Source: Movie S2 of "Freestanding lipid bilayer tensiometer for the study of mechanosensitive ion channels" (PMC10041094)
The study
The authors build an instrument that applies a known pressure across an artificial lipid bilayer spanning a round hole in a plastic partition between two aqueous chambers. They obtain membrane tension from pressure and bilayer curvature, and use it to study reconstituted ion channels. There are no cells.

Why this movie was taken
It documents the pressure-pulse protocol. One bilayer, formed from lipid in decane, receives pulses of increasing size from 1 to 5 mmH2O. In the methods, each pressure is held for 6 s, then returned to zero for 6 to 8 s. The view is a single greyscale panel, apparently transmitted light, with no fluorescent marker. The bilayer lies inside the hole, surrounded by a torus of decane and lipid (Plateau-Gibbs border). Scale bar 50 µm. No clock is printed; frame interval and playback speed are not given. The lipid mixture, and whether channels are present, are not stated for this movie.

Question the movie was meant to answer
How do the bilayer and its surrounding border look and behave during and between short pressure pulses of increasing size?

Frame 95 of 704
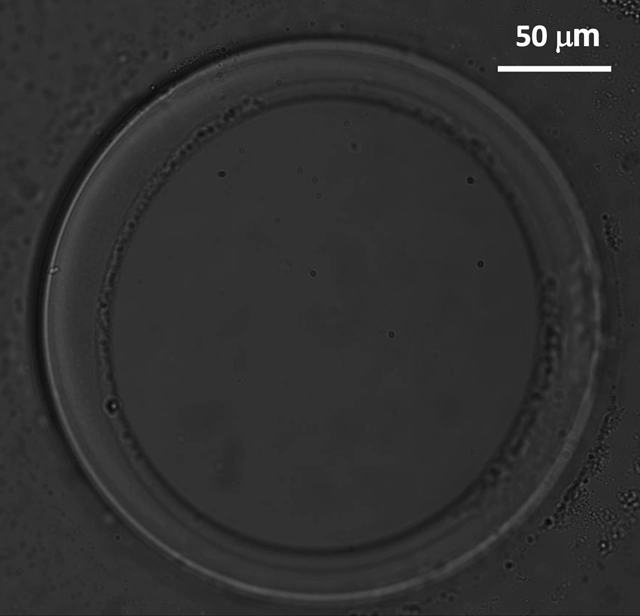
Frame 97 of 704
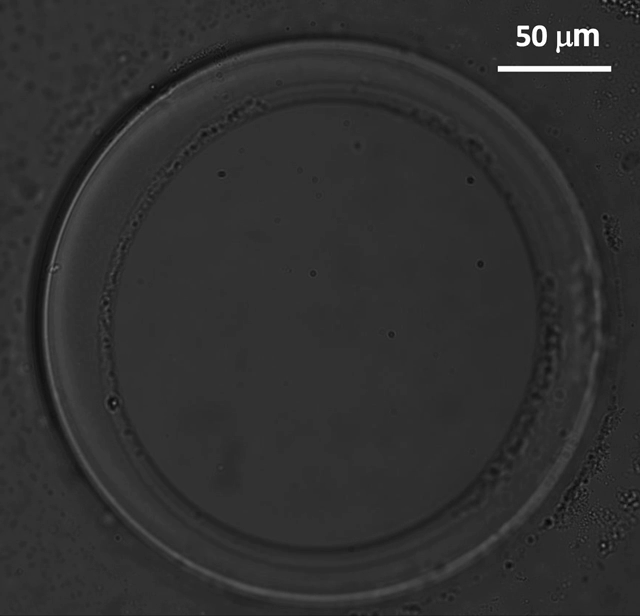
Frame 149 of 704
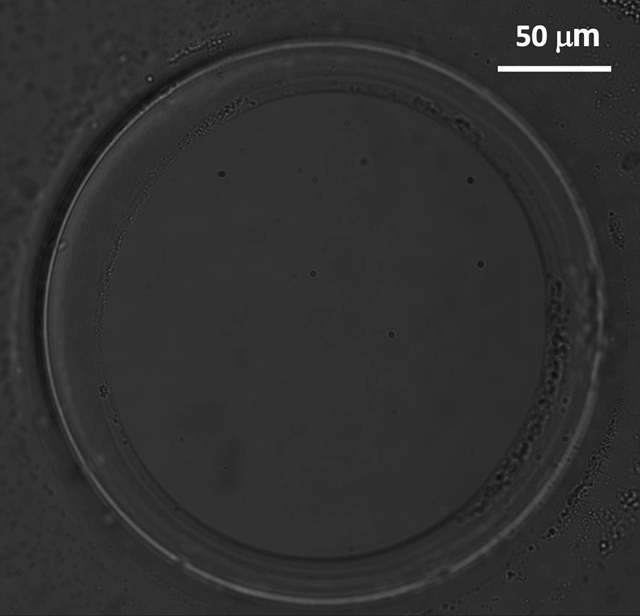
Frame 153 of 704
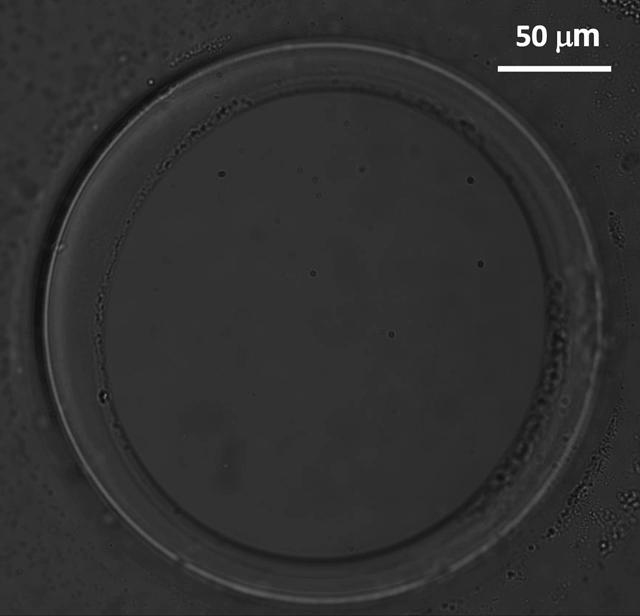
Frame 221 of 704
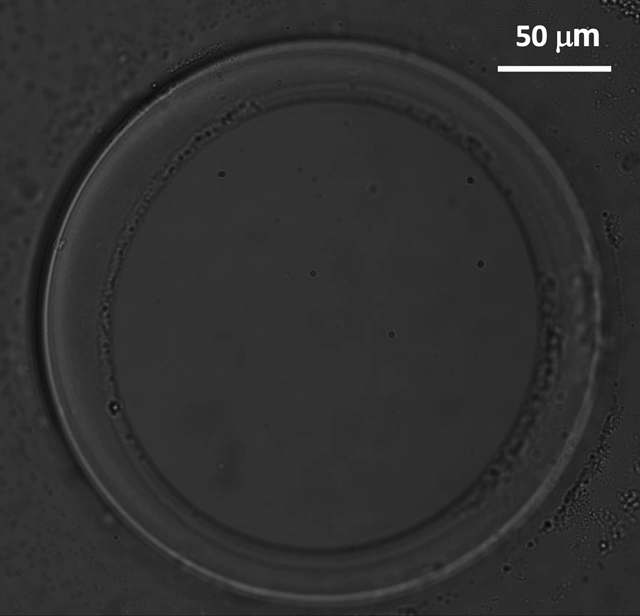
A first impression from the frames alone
Film and partition appear tilted to the optical axis, so sideways steps encode bowing. At each noted onset the free speck steps sideways in the same sense (clear at 347-351 and 471-481) and steps back at release (399-405, 535-539). The speck drifts a long way around the disc meanwhile, so a radial cap displacement should have changed direction. Steps grow with nominal pressure, about 1.5, 3 and 6 µm at the second, fourth and fifth onsets. The two flanks also change focus differently, and deposits on the plastic look blurred beyond the sparsely loaded flank but sharp beyond the dense one. A few degrees of tilt, or oblique illumination, would turn axial displacement into a sideways image shift. If so, the face-on movie holds a relative gauge of cap height that the notes treat as hidden.

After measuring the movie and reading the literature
Sideways speck steps need not mean tilt
When pressure bows the artificial membrane, specks near it jump in the picture, but their directions differ, and a second movie shows that objects shift sideways merely on refocusing, so the jump is probably slanted lighting plus moving water and is not evidence of a tilted membrane.

The tests that would settle this, a focus stack of the hole edge and a known lamp angle for Movie S2, cannot be run on the published file. What follows is one bilayer with six specks, plus one companion movie.

When pressure bows the membrane, specks in the disc do jump and jump back. Camera dust stays still. The main speck moves 1.5, 4.3, 3.9 and 5.8 µm to the right at pulses 2 to 5, although the first value is barely above the quiet-time scatter (0.9 µm) and the series is not monotonic. A second speck near the disc centre, where a radial motion should be small, moves rightward in nine of nine events, seven of them clearly.

The claim of one fixed direction fails. Rightward steps occur in 35 of 42 speck-events, but in only four of nine for the two specks C and F. The main speck's step turns as it drifts round the disc, and at the second release it is almost perpendicular to the supposed direction. A common sideways step explains a third of the variance; letting each speck add its own radial part raises this to 77%. That radial part may be water displaced by the cap; a single distant floater supports this, and it is otherwise untested.

Movie S1 was refocused during recording. When only focus changes, eight of eight patches of material on the plastic shift left, by 7 to 22 px in the first refocus and 3 to 11 px in the second; dust and quiet stretches show 0.4 px or less. The sharp cap outline stays within about 5 px of the sharp hole, while the blurred hole appears 30 px to the left. A strongly leaning film would displace the sharp cap, so slanted light is the better account. With focus unchanged the growing cap drifts right, as specks do in Movie S2.

Several results count against a simple version. The S1 shift varies across the field and has a vertical part, so a single lamp angle is not enough; the return refocus is matched poorly, with seven of eight patches moving back; and the sharp hole fit itself varies by up to 10 px late on. Unequal sharpness of deposits is real in both movies and does not separate tilt from deposits at different heights. A tilt near 2° remains possible.

The paper's text that I read, and Figs. 1, 2, 5 to 8 and SI Figs. 1 and 2, do not report the shift; Fig. 8A shows the eccentric rings without comment in its caption. Sideways shift with defocus under tilted light is known (PMC5548809). I rate this as an imaging effect plus probable flow: a caution for users of such movies and a weak gauge of height.

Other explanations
1. Film or partition tilted by several degrees (15% as the main cause). For: left/right sharpness difference in S2. Against: in S1 the in-focus cap stays within about 5 px of the in-focus hole, and four deposit regions on different sides (UL, UR, L, R/LR) reach 0.8-1.0 of their best sharpness in the same refocus. Against that: after the second refocus UL stays at 0.82 while UR and L fall to about 0.3, so height differences across the film exist; tilt, deposits on both faces of the 100 µm film, and piles are not separated. A tilt of about 2° is not excluded.
2. Focusing axis not parallel to the optical axis (5%). It would also move fixed objects on refocus, but would offset the sharp cap from the sharp hole unless cancelled by tilt.
3. Purely radial displacement (5%). For: A's rotating step. Against: B near the centre, and E left of centre moving +x 9/9.
4. Uneven border thinning dragging the film (10%). For: the border circle shifts from x = 325 to 334 in pulse 5 and back. Against: it moves to 322 in pulse 2, the wrong way, and does not explain fixed material moving in S1.
5. Camera jump (<1%): excluded by dust.

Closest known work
PMC5548809 (opened), nearest: tilted illumination shifts a diffraction pattern sideways with axial distance, and the angle is recovered from the shift. Same principle; that work is lensless phase retrieval. What is left here is only its occurrence in these bilayer movies.
PMC11192074 (opened at passages): follow-up freestanding bilayer microscope, excitation at 39°, transillumination through a bottom window; the passages read do not describe this shift.
PMC10041094 (source, opened): measures cap height with a focus gauge; no sideways shift described.
PMC5449052, PMC9144669, PMC12750401: seen in search 31, not opened.

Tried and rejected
Camera jump: excluded by dust. One-direction step: contradicted by C, F and A's rotation. Purely radial step: contradicted by B and E. One-shot correlation across the S1 refocus matched poorly and was replaced by frame-by-frame chaining with dust and quiet controls. A spot at (441, 277) in S1 taken as dust moved -7.4 px and was dropped as not dust. S1 ghost-ring fits at 161-301 are unstable and not used. First, uncorrected step table mixed drift with step and was replaced. Most short automatic tracks were compression texture and were dropped.

